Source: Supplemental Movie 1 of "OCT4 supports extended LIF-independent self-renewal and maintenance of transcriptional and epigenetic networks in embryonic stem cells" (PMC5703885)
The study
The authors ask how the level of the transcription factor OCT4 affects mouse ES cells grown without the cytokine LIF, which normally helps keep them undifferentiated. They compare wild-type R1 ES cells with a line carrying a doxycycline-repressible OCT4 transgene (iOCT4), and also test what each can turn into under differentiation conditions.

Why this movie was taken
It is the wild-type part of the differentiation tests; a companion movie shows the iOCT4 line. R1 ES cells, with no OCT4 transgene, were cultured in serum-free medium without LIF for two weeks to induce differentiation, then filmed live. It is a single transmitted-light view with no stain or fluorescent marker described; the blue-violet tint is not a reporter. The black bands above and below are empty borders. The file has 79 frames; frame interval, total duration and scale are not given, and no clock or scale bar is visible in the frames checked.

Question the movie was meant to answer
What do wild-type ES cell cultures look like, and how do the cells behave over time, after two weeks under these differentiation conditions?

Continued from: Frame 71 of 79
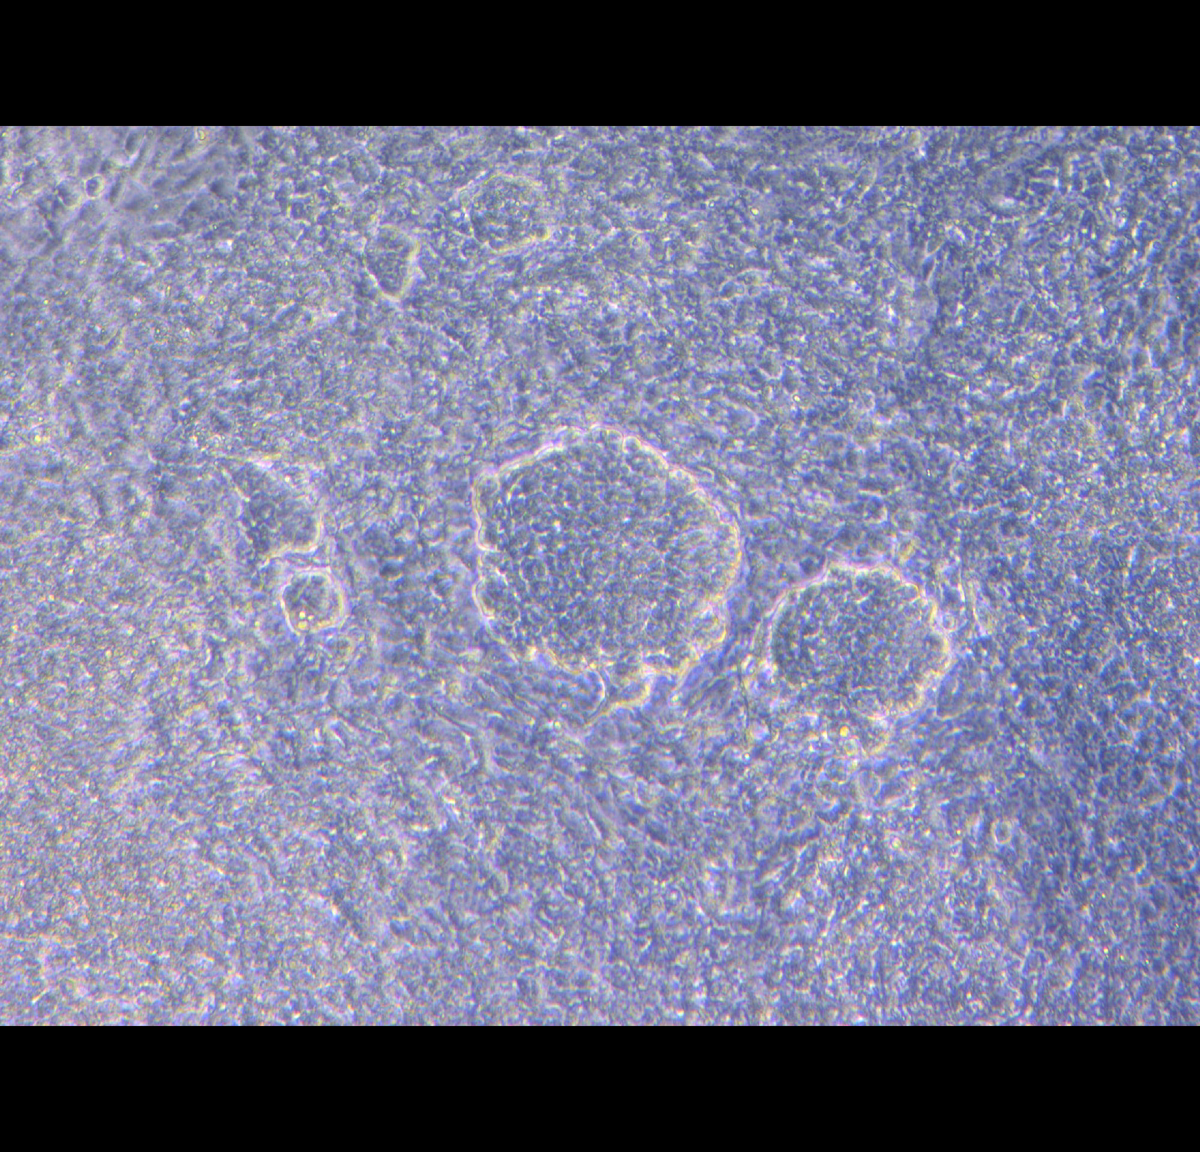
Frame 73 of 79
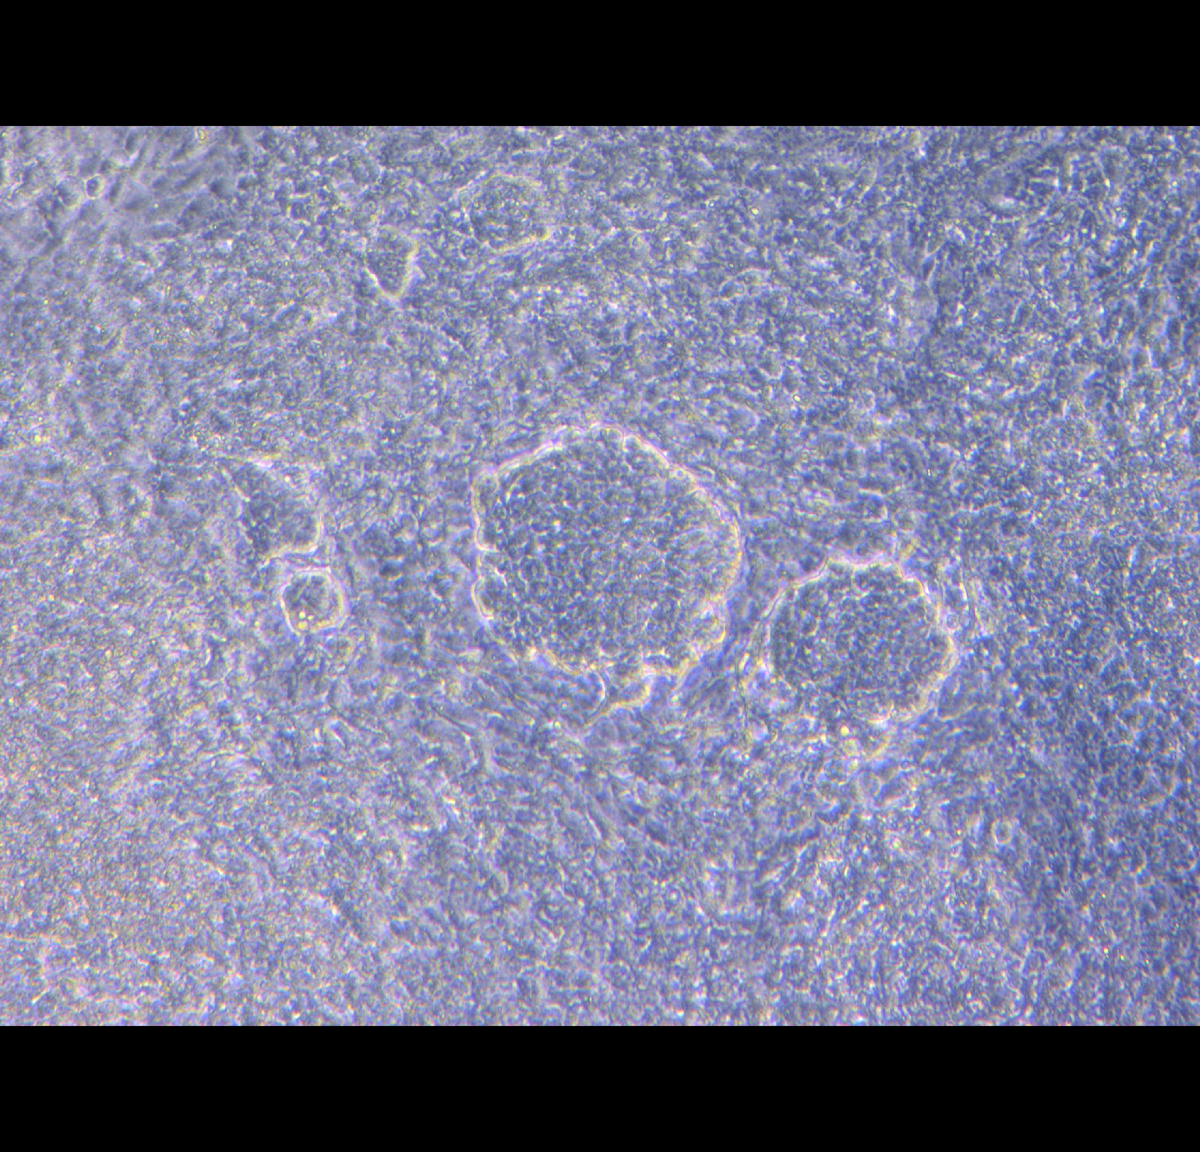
The neighbouring island is relaxing from its own beat, and most of the recoil is complete by frame 72. Its whole rim moves back outward and its bunched cells spread, with little further change by frame 73. This quick reversal resembles the central island's, so both patches probably share the same machinery for clearing calcium and detaching cross-bridges.

The near margin takes part, returning toward the central island, though it had moved less than the upper and far margins, perhaps because the tissue between the islands restrains it. The neighbour's beats tug the central island only slightly, while central beats visibly displace the neighbour. The neighbour had shortened at least as much for its size, so the weaker tug probably reflects a smaller patch rather than weaker contraction.

The central island stays expanded throughout, so the neighbour's beat triggers no visible response there. This is weak evidence for independent pacemakers, because the central cells shortened only at frame 70 and could still have been refractory when the neighbour fired. The triangular island twitches alone at frame 73.

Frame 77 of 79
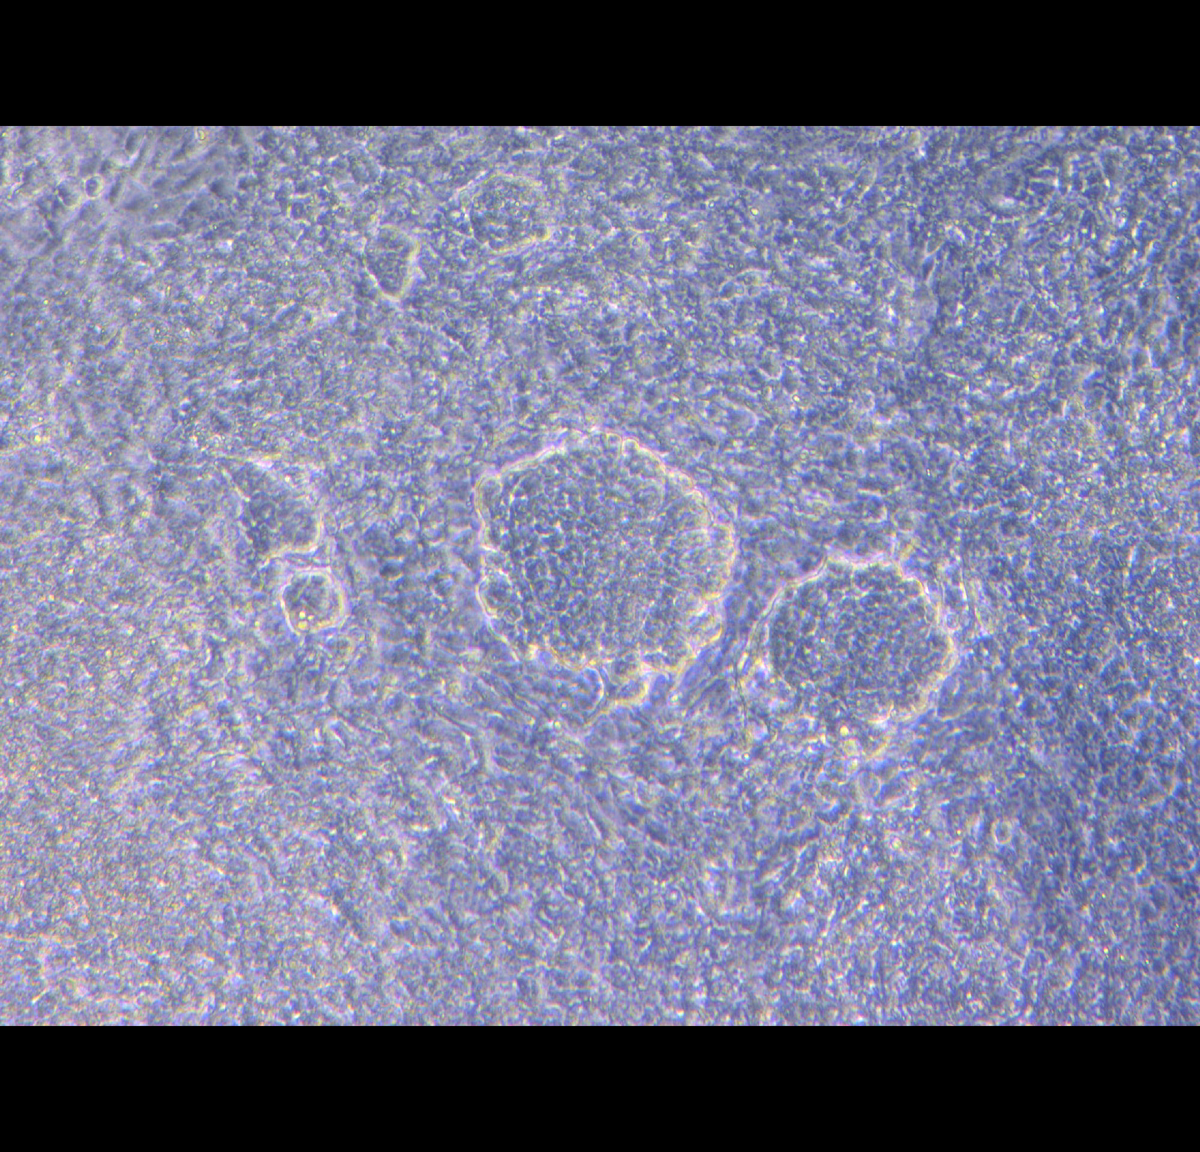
The central island is contracting for the eleventh time, seven frames after the tenth, so its last three pauses are all seven frames and the one before them six. It rested expanded through frame 76. By frame 77 its margins have drawn inward all round, its cells have bunched and folds have sharpened inside the right edge. The neighbour's near margin leans toward it while its upper and far margins stay extended, as in a passive tug.

During these three equal pauses, the neighbour fired just before one central beat (frame 62), not before the next, and just after it (frame 71). Excitation entering a recovered central island would probably have reset its pacemaker. The unchanged interval instead supports a local pacemaker, probably in cardiomyocyte-like cells, that the neighbour barely influences, although the frame-71 beat could have met refractory cells.

The rhythm now looks steadier than the earlier pauses of six to nine frames. Through each rest the outline creeps outward without interruption, so hidden full-sized central beats are unlikely, but differences of less than a frame are not resolved.

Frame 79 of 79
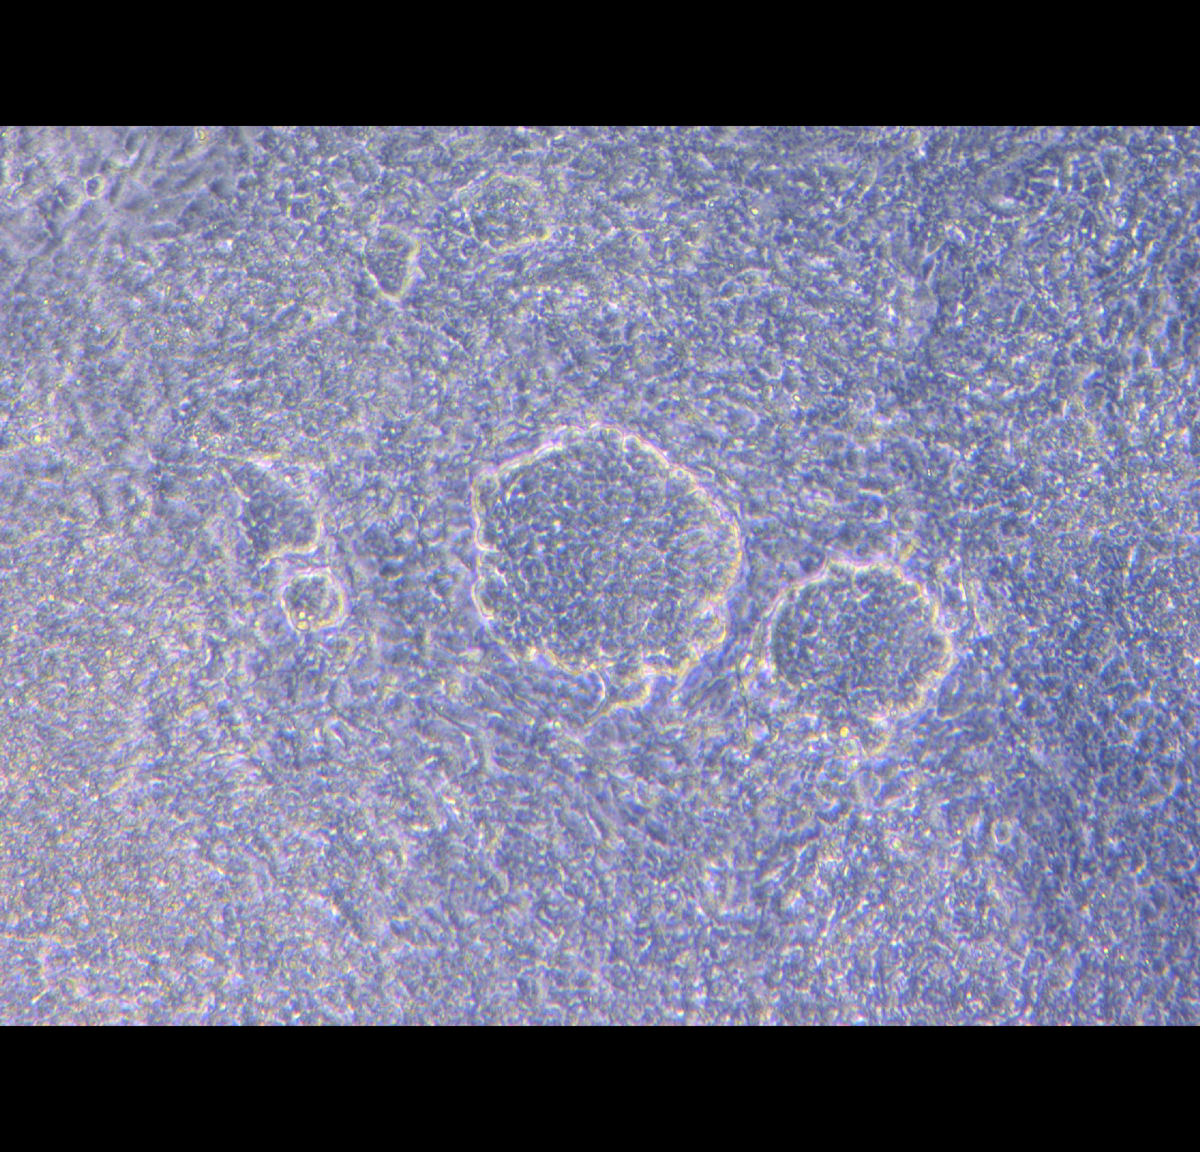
The central island has relaxed from its eleventh beat, and the neighbour is now contracting. The central margins recoil mostly by frame 78, and the bunched cells have spread into a finer mosaic by frame 79. In that last frame the neighbour's rim draws inward on every side, about half as far as in its strongest beats, and its cells look more crowded. Its near margin moves away from the central island, so a pull from there cannot explain this. It has probably been caught early in the beat.

This beat comes eight frames after the neighbour's last and two frames after the central one, against one frame last time. That shifting lag fits separate pacemakers, though slow, variable conduction remains possible. The movie ends before recovery. The triangular island also twitches at frame 78, and one of the small paired islands and the ring-shaped island at frame 79.

Wild-type R1 cells, after two weeks without LIF, have therefore formed two large, recurrently contracting islands and several smaller beating sites, probably cardiomyocytes, within a carpet that is mostly moved passively. Confirming this would need troponin staining and calcium imaging.

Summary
After two weeks without LIF or serum, wild-type R1 cells have formed a crowded, mixed culture in which two large compact islands and several smaller sites contract spontaneously. The cells are probably cardiomyocytes: pacemaker cells would depolarise, excitation would spread through gap junctions, and calcium would trigger sarcomere shortening. None of these steps is visible.

The central island shortened eleven times, at frames 4–5, 11, 19, 28, 34, 43, 50, 56, 63, 70 and 77, and mostly recoiled within one or two frames. Its pauses ranged from six to nine frames, and the last three were seven each. In a full beat its radius shortened by about 4%, all its margins drew in, and its cells bunched and spread without visibly changing neighbours. It returned to nearly the same outline after each beat, so beating left no lasting compaction.

The neighbouring island beat by itself at frames 2, 31, 52, 62 and 71. It also beat at frames 10–11, 19–20 and 42–43, overlapping central beats that tugged it, and was contracting again at frame 79. Far smaller twitches recurred in a triangular island, a ring-shaped island, a pair of small islands and the carpet at one edge of the field (for example frames 16, 32 and 59). Most of the remaining carpet moved only passively.

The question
The movie answers the question partly. It clearly shows what the culture looks like: compact, sharply bordered islands within a dense carpet of varied cells (frame 1). It also clearly shows recurrent, reversible contraction of the central island (for example, frames 28–29 and 70–71) and of its neighbour (frames 31, 52 and 71), with smaller sites beating on their own schedules. Wild-type cells can therefore produce contractile tissue under these conditions, probably cardiac; the authors' caption calls the cells cardiomyocyte-like.

It does not establish lineage, OCT4 level, the proportion of cells that differentiated or the true beat rate, because there are no markers or time scale. One field cannot represent the whole culture. The companion iOCT4 movie also shows recurrent contraction at several sites with different timings, but one field of each line cannot rank them.

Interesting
1. The two large islands probably have separate pacemakers. The central island fired about every seven frames and the neighbour about every ten, and the neighbour fired before (frames 62–63), with (frame 43) or after (frames 70–71) the central beat. Confidence is fairly high that neither drives the other beat for beat. In other work, cardiomyocyte networks joined through fibroblasts conduct more slowly and sometimes lose synchrony [PMC3123623], and the carpet might isolate the islands similarly. Fast calcium imaging, pacing one island and blocking gap junctions would test this.

2. The islands may still nudge each other. Each tugs the other's facing margin, and the two shortest central pauses, ending at frames 34 and 56, each contained a neighbour beat two to three frames after a central one. Stretch or weak electrical coupling might advance the next beat. Confidence is low with two cases. Stretching the central island at set phases of its cycle, with and without a gap-junction blocker, would test this.

3. Contraction seems to travel across the central island. In beats caught early (frames 4 and 56) the right and lower sides have drawn in while the upper margin lags, and the upper margin is relatively more drawn in during beats caught later. The pacemaker may sit toward the right or lower side, though softer or thicker tissue could also delay the upper margin. Confidence is moderate. High-speed voltage imaging would separate these.

